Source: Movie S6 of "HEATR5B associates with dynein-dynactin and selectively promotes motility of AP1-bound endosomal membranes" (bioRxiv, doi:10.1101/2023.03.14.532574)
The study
The authors examine HEATR5B, a protein that interacts with the AP1 clathrin adaptor complex, and its fly homologue Heatr5, using biochemistry, human cell lines and Drosophila embryos.

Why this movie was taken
It compares live syncytial blastoderm Drosophila embryos from control mothers (nos-cas9) with embryos from nos-cas9 gRNA-Hr5 1+2 mothers, in which Heatr5 is disrupted by CRISPR in the female germline. Anti-AP1γ antibody bound to Alexa555 secondary antibody was injected at the junction of the yolk and basal cytoplasm; the single greyscale channel shows this label. Spinning disk microscope, 60x objective. Apical is up; in these embryos microtubule minus ends lie apically above the nuclei and plus ends extend basally. Two panels side by side, without labels in the frames supplied; from the caption order, left is probably control and right Heatr5-disrupted. The methods give 1 frame per s; the movie covers 252 s. No clock or scale bar is visible in those frames.

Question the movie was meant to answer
How does the AP1γ label behave over time in each type of embryo, and does it differ between them?

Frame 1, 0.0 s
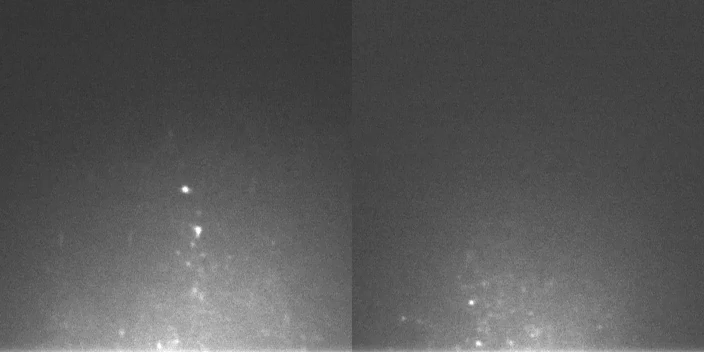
The syncytial blastoderm is one shared cytoplasm, with nuclei lined up beneath the embryo surface and yolk below. Microtubules run along the apical-basal axis, so a cargo pulled by dynein, the minus-end motor, should climb from the basal injection site toward the nuclei and past them, while kinesins would carry it back down. AP1 is a clathrin adaptor that cycles between cytosol and trans-Golgi or endosomal membranes. The injected antibody should therefore report AP1γ both as a diffuse pool and as puncta on membranes, although bivalent antibodies could also cluster their targets. The experiment asks whether AP1-bearing structures need Heatr5 to move along these tracks.

In both embryos the label is still concentrated basally, as a haze of probably free antibody and soluble AP1γ-antibody complexes. In the probable control, though, bright puncta already form a loose column reaching well apical of the densest haze, which suggests that some cargo has travelled along microtubules since injection. In the probable Heatr5-disrupted embryo, puncta are present but stay nearer the injection site, so antibody can still form or find discrete structures there. A single frame shows position, not motion, and differences in injection depth or time since injection could produce the same contrast.

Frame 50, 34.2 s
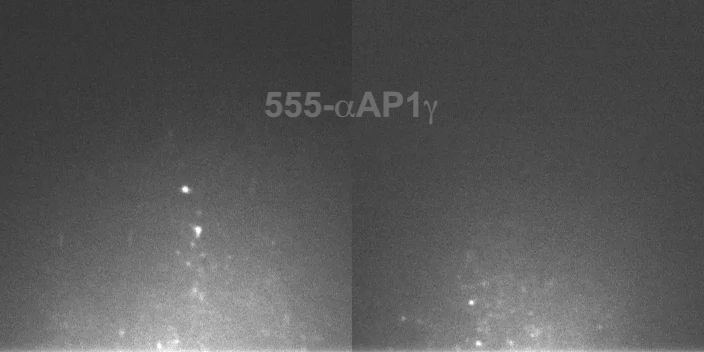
Neither embryo can be shown to have done anything over this interval, because the movie holds its opening image under a title naming the AP1γ antibody label. Every punctum keeps its exact position, shape and brightness, and the diffuse haze keeps even its fine grain. In live cytoplasm, diffusion alone would jostle small particles and reshuffle the haze within seconds, so this stillness should not be read as stalled or tethered AP1γ cargo, in either the probable control or the probable Heatr5-disrupted embryo.

The control's more apical puncta therefore remain a difference in starting position, with no evidence yet on whether dynein or kinesin is moving them. Biological time starts only when the puncta and haze begin to change, so the labelled times run ahead of the recording by at least this interval, and any speeds should be measured from that later point.

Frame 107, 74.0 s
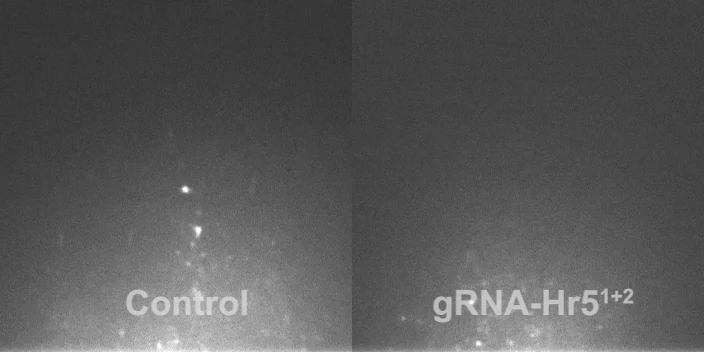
The AP1γ-bearing structures again show no motion in either embryo, because the movie is still holding its opening image: every punctum not hidden by lettering keeps its place and shape, from the control's apical-most spot to the small basal ones. This stillness says nothing about motor activity or tethering.

What the interval adds is identity. The embryo with puncta strung apically is now labelled Control, and the one with puncta confined basally is gRNA-Hr5 1+2, so the earlier "probable" assignments are confirmed. The starting difference therefore runs in the direction expected if Heatr5 helps AP1-positive membranes move toward microtubule minus ends, but it remains a single snapshot of one embryo each, and injection depth or timing could still explain it. Transport can be judged only once the puncta and haze begin to change.

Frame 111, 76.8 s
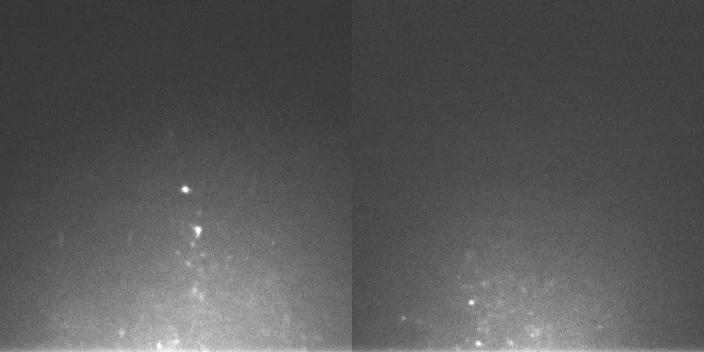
Neither embryo has visibly moved its AP1γ-bearing structures: as the genotype labels fade, the puncta beneath them reappear in place and the haze keeps the same grain, so this is still the held opening image and says nothing about dynein or kinesin activity.

The unobstructed view gives a baseline for judging transport. The Heatr5-disrupted embryo has one bright punctum and many faint ones near the injection site, so labelled structures are present there before any movement is seen. The control's diffuse label is also brighter and extends further apically, which free antibody could do by diffusion without motors. The control may therefore have received more label, or had it placed higher, so the direction and persistence of individual puncta will be better evidence than their starting height.

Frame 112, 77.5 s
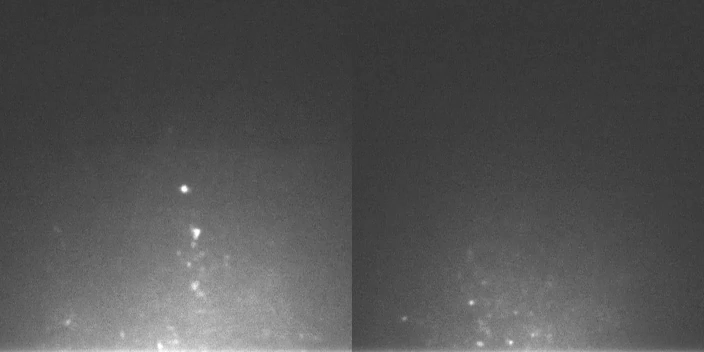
Live recording now appears to be running, and in both embryos the AP1γ-bearing structures are mobile on a small scale, without any established long-range transport. In the control, the apical-most bright punctum hardly moves, the bright cluster below it slips slightly basally, and a punctum lower in the column edges apically. Such mixed, tiny displacements fit jostling in the cytoplasm or brief motor pulls in either direction. A punctum also becomes visible near the control's base, away from the column, but it could have entered the focal plane rather than travelled along it.

In the Heatr5-disrupted embryo, the brightest puncta essentially stay put near the injection site, while several faint ones dim or change. The whole of that panel darkens by the same 13% or so, including apical cytoplasm with almost no label, so this is a change of display scaling, and fading puncta do not mean bleaching or AP1γ leaving membranes.

One step cannot separate dynein-driven runs from random motion, and therefore shows no genotype difference in motility yet. At the stated 1 frame per s each live step lasts 1 s, although the labels advance by only 0.7 s, so cargo really moves about 1.4 times more slowly than the labels imply.

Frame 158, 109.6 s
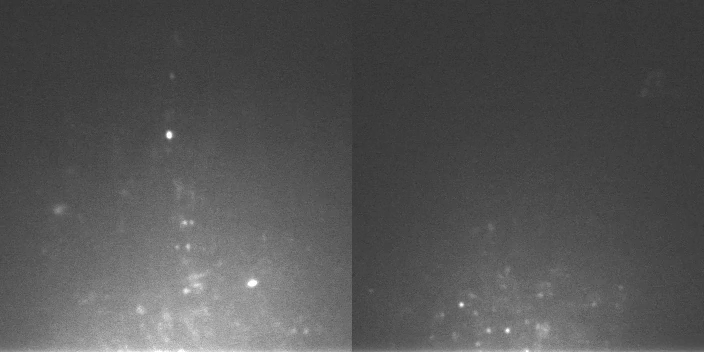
Control AP1γ-bearing structures now make net apical runs, the direction expected for dynein pulling toward microtubule minus ends. The leading bright punctum climbs, then slips back basally as bright cargo runs up beneath it until the two almost touch. They part again: the leader climbs away alone, while the follower slips back and dims, probably leaving the focal plane, so close contact did not mean fusion. The leader later makes another sharp step within about 3 s and slips back a little. Pauses and backsteps could reflect kinesin opposition or dynein detaching. The fastest run is away from the column: a punctum appears basally and climbs nearly a quarter of the field height in about 8 s, while a bright one on the opposite side rises briefly and stops. Trailing puncta form a narrow file, as if sharing a microtubule bundle, but many do not advance.

In the Heatr5-disrupted embryo, most puncta shuffle near the injection site. One faint leading punctum climbs about a tenth of the field height, and a dim, blurred structure, visible only as a smear, apparently rises quickly to a far-apical position and stays. Movement is therefore not abolished, but no in-focus run matches the control's. This first motility difference supports Heatr5 promoting minus-end transport, though it comes from one embryo each and the control's brighter label makes runs easier to detect.

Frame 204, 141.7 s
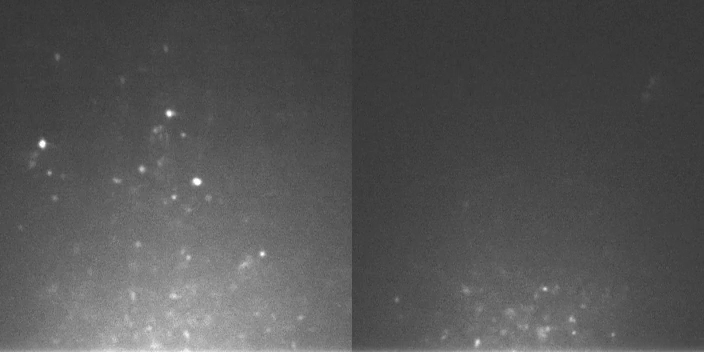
Control AP1γ-bearing structures are now moving apically along several routes, consistent with dynein engaging cargo across the microtubule array. To one side of the original column, a very bright punctum appears basally and climbs quickly before it blurs and fades. Before it fades, a second punctum farther to the side makes its own run, covering about a fifth of the field height in some 6 s before slowing. Both are visible at once, so these are separate cargoes that engaged dynein within seconds of each other. The original leader gains little height, with small reversals. Fainter cargo catches up and sits beside it, but then separates and dims, so contact did not mean lasting fusion. Lower down, several small puncta converge into one bright spot that stalls, perhaps through vesicle clustering, fusion or antibody cross-linking. Many trailing puncta do now advance, and the narrow file is breaking up.

In the Heatr5-disrupted embryo, puncta keep shuffling and flickering near the injection site and the earlier faint leader is lost. Late on, another very faint punctum apparently climbs well clear of the basal group, near the limit of detection. Discrete bright puncta there stay basal, so the contrast no longer rests on the control's brighter haze alone, and Heatr5 loss probably impairs productive minus-end transport more than AP1γ puncta formation.

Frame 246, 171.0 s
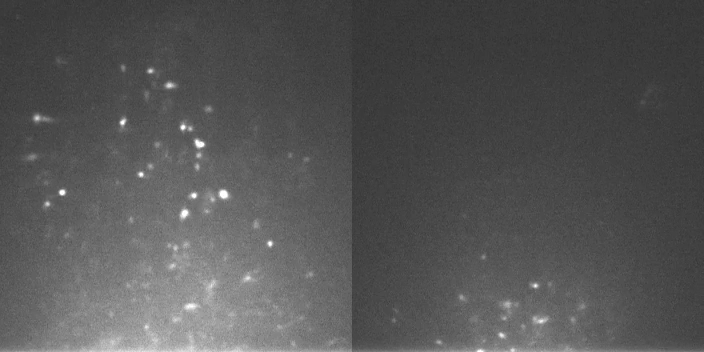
Minus-end transport of AP1γ-bearing structures continues in the control, mostly as bursts between pauses. A very bright punctum appears basally beside the column, holds for several seconds, then climbs rapidly, as if dynein became engaged or began winning against opposing motors. A brief focus change could contribute to its appearance, but not its sustained climb. The bright spot that had stalled moves again and resolves into two closely associated puncta. A newcomer had joined it, so this may be a cluster travelling together, and the earlier convergence need not have been fusion.

Behind them more cargo ascends the column, some smeared along the apical-basal axis; one such structure covers nearly a quarter of the field height in about 10 s. The two apical-most bright puncta first climb about a tenth of the field height each within some 15 s, then hover at similar heights, while a lower side punctum slips back after a small gain, so progress is not uniform.

In the Heatr5-disrupted embryo, bright puncta persist near the injection site without a sustained climb. A faint one just ahead of them merely lingers, and a few fainter ones higher up hold or drift slightly basally. Repeated control runs strengthen the case that Heatr5 promotes productive dynein transport.

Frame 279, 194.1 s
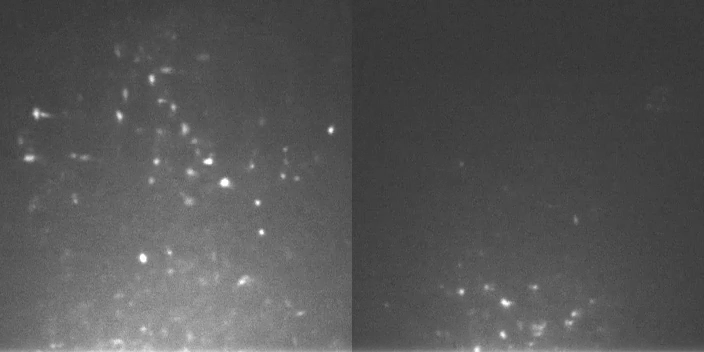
Dynein-directed transport is now more clearly reduced than abolished without Heatr5. In the disrupted embryo, a moderately bright AP1γ punctum appears just above the basal group and climbs about 15% of the field height in roughly 6 s, a pace close to the fastest control runs, then hovers and drifts back. On the other side, a faint punctum steps up, slips back, then creeps apically for about 20 s, well clear of the basal group. Most bright cargo stays near the injection site. Residual Heatr5 or another route of dynein recruitment could explain these runs, which suggests that what is lost is mainly the chance of starting a run rather than its speed.

Control cargo still moves in bursts and pauses. One side punctum slips back, climbs steadily for several seconds and then hovers, while a bright one appears far to the opposite side and climbs within seconds. Fainter cargo overtakes a slow bright punctum, suggesting that each structure's motor engagement varies independently. The closely paired cluster climbs and spreads into separate spots, favouring association over fusion. Yet the brightest column puncta gain little height, and a new very bright basal one has not moved. Control runs remain far more frequent.

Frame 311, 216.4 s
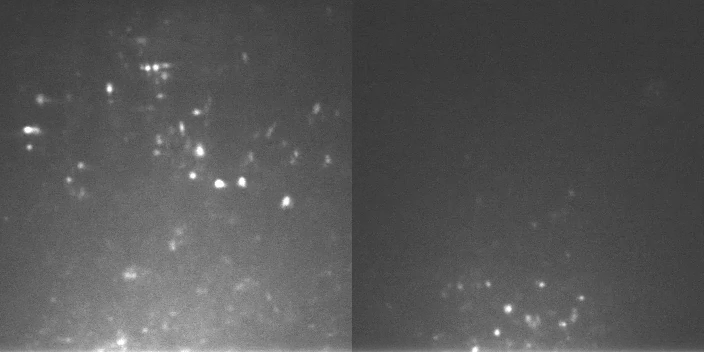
Residual minus-end transport is now clearer in the Heatr5-disrupted embryo. The AP1γ punctum that had made a fast run and drifted back pauses, then climbs again for roughly 10 s. The faint one that had long lingered just ahead of the basal group finally leaves it and climbs about 15% of the field height over some 20 s before dimming, so a long pause did not mean permanent detachment from the tracks. The most apical faint punctum creeps a little and slips back. The bright puncta stay near the injection site. The best mutant climb rivals some control runs in distance and pace. Heatr5 loss probably makes productive dynein engagement rarer, though small or out-of-focus cargo could behave differently.

In the control, an upper punctum slips back as a lower one rises to meet it. They pause as one spot, which then stretches along the microtubule axis and climbs rapidly. Other cargo steps up and stalls. One side punctum instead drifts basally for nearly 30 s while dimming, perhaps carried by kinesin or released by dynein. The bright basal punctum does not climb either and slips slightly basally, so Heatr5 does not guarantee a run.

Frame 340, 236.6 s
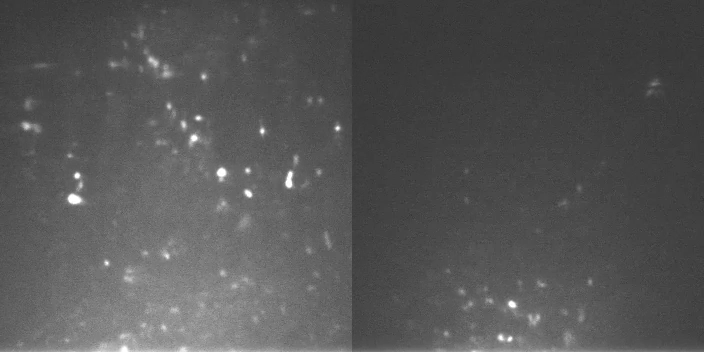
Control AP1γ-bearing structures make another strong run toward microtubule minus ends, and their motion shows how unevenly dynein output is delivered. A punctum becomes visible above the basal pool, brightens and climbs a third of the field height in about 20 s, slowing as it nears fainter cargo ahead. The brightening probably reflects entry into focus, though merging with other cargo is possible. The slowing could come from kinesin opposition, fewer engaged dyneins or crowding. On the other side, bright cargo hovers, then steps up and elongates along the microtubule axis with a second spot close ahead. Neighbouring bright puncta diverge: one gains little height while another slips basally. The persistent basal punctum, now a dimmer cluster, still does not climb.

In the Heatr5-disrupted embryo, the bright puncta shuffle basally and the faint leaders mostly linger, so the recent residual climbs are not sustained. The blurred far-apical structure, in place since early in the recording, shifts slightly farther apically and sharpens over a few seconds, probably by moving into focus. It shows that some AP1γ label can lie far apically without Heatr5; its early, smeared rise suggests that it was transported there, but too faintly to be sure.

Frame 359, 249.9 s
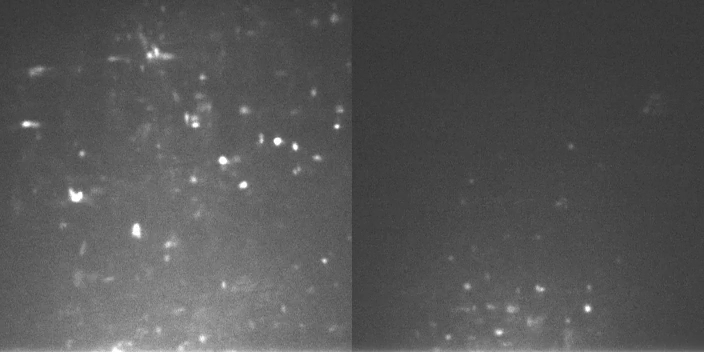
Minus-end transport is still being switched on in the control. The AP1γ-bearing cluster that has sat above the basal pool for more than a minute, dimming as it did so, lingers a little longer, then becomes compact and much brighter and climbs quickly in the last 6 s or so. Coalescence or refocusing could explain the brightening, but the climb suggests effective dynein engagement after a long delay. Farther apically, a blurred punctum apparently makes a longer run that slows as it goes. The elongated side cargo rises and resolves into two separating spots that then hover, again favouring loose association over fusion. Elsewhere a small punctum joins a bright, slow body, leaving it two-lobed.

In the Heatr5-disrupted embryo, the punctum that had made the earlier fast run now climbs slowly but persistently, gaining about a tenth of the field height. Bright puncta stay basal, and the far-apical structure blurs and sinks slightly. In these two embryos, Heatr5 loss thus appears to make productive minus-end runs rarer without abolishing AP1γ puncta or their motility.

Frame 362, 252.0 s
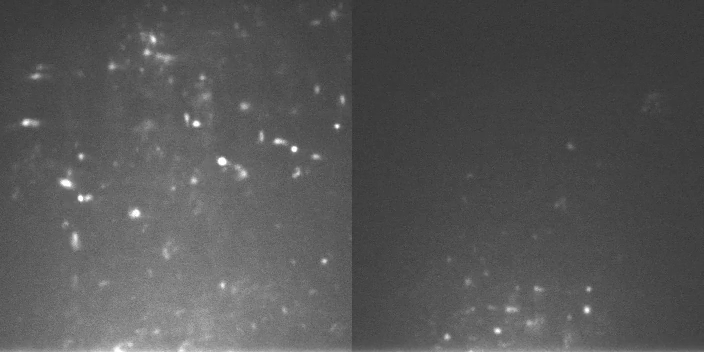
Control AP1γ-bearing structures are being pulled apart as well as along. The two-lobed body extends an arm apically, then separates in about 2 s: one bright part advances while a close pair stays behind. Dynein probably pulled harder on one part, and the parting again favours loose association over full fusion, though scission of a stretched membrane could look similar. In the apical-most cluster, one spot likewise moves ahead of its neighbour.

The compact cluster that had just begun its run keeps climbing but slows and loses its elongated shape, as if net motor force were falling. More basally, a fainter structure becomes stretched along the microtubule axis and climbs steadily at a faster pace, so brighter cargo is not necessarily faster.

In the Heatr5-disrupted embryo, bright puncta stay basal and the faint leader that had been climbing now pauses. The movie ends with the same contrast: rarer productive runs without Heatr5, in one embryo each and with dimmer label in the mutant.

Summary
In the syncytial blastoderm, apical-basal microtubules offer tracks from the yolk toward the nuclei. Dynein should carry AP1γ-bearing membranes apically, with kinesins opposing it; motors and nuclei are unlabelled here. The opening image is held until about 77 s, so earlier stillness is not biological. The 251 live frames fit 1 frame per s, so the live part spans about 251 s and real durations are about 1.4 times those implied by the labels.

From about 77 to 110 s, control puncta began net apical runs, along a narrow file and to its side. By 142 s they were climbing by several routes, and by 216 s many bright structures lay far above the basal pool. Progress came in bursts, pauses and backsteps; some puncta drifted basally, and one cluster sat for over a minute before climbing. Structures also met, travelled together and separated, including at 250-252 s. The diffuse label rose apically and fell basally throughout, by diffusion or as unresolved cargo.

In the Heatr5-disrupted embryo, AP1γ puncta were present throughout, but bright ones mostly shuffled near the injection site. Occasional climbs occurred from early on (about 96-107, perhaps 131-142, 177-181, 196-212 and 237-250 s), the fastest covering about 15% of the field height in roughly 6 s. Motility was reduced but not abolished.

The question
The AP1γ label behaves differently in the two embryos. In the control, discrete structures make repeated, mostly apical runs and become distributed far from the injection site. In the Heatr5-disrupted embryo, most remain basal, with rare climbs. Per second of tracked punctum, apical runs were roughly 8 to 10 times rarer, although the best mutant run was nearly as fast as control ones. The 76.8, 141.7, 216.4 and 252.0 s frames show the diverging distributions; the intervals 77-142 and 171-250 s show the runs. The movie answers clearly for these two embryos, but only partly for the genotypes: there is one embryo each, the panels may be scaled differently, and injection depth may differ. It supports Heatr5 promoting minus-end transport, without showing dynein directly or proving every punctum is AP1 membrane. Companion movies of the study fit this reading: the label stays mostly basal when dynein is blocked by antibody, disperses upward after colcemid is inactivated, and bcd RNA still climbs in a Heatr5-disrupted embryo, so tracks and dynein are not generally lost.

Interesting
1. Without Heatr5, the brightest structures made no detected runs, whereas the brightest control structures ran often. Heatr5 might be needed most by larger or AP1-rich cargo. Yet at matched displayed brightness dimmer puncta also ran several-fold less often, and the fastest mutant climber was moderately bright, so the loss is not confined to bright cargo. Confidence is low, since focus and display scaling affect brightness. Tracking many embryos, with calibrated intensities and dynein labelled, would test this.

2. Control structures join, travel together and then separate (around 142-171 s and 250-252 s). They may be loosely tethered endosomes, though antibody cross-linking could link them and membrane scission could part them. In reconstituted transport, opposing motors stretch a vesicle during a tug-of-war (PMC10662051), so some elongation could be one membrane under load. I am fairly confident of the separations, but not of their cause. Fab fragments or tagged AP1γ, with a second membrane marker, would distinguish these.

3. Several slow or hovering upper control structures are stretched sideways or lie side by side (216.4 and 252.0 s), although elongated structures in the apical half more often align with the apical-basal axis (about half, against about a quarter across it). They could be tubules, clusters, cargo leaving the main tracks, or cargo docking at Golgi elements, which AP1γ puncta are seen to meet in a companion movie; optical stretching is also possible. Confidence is low. Labelling microtubules, Golgi and nuclei with faster volumetric imaging would test this.

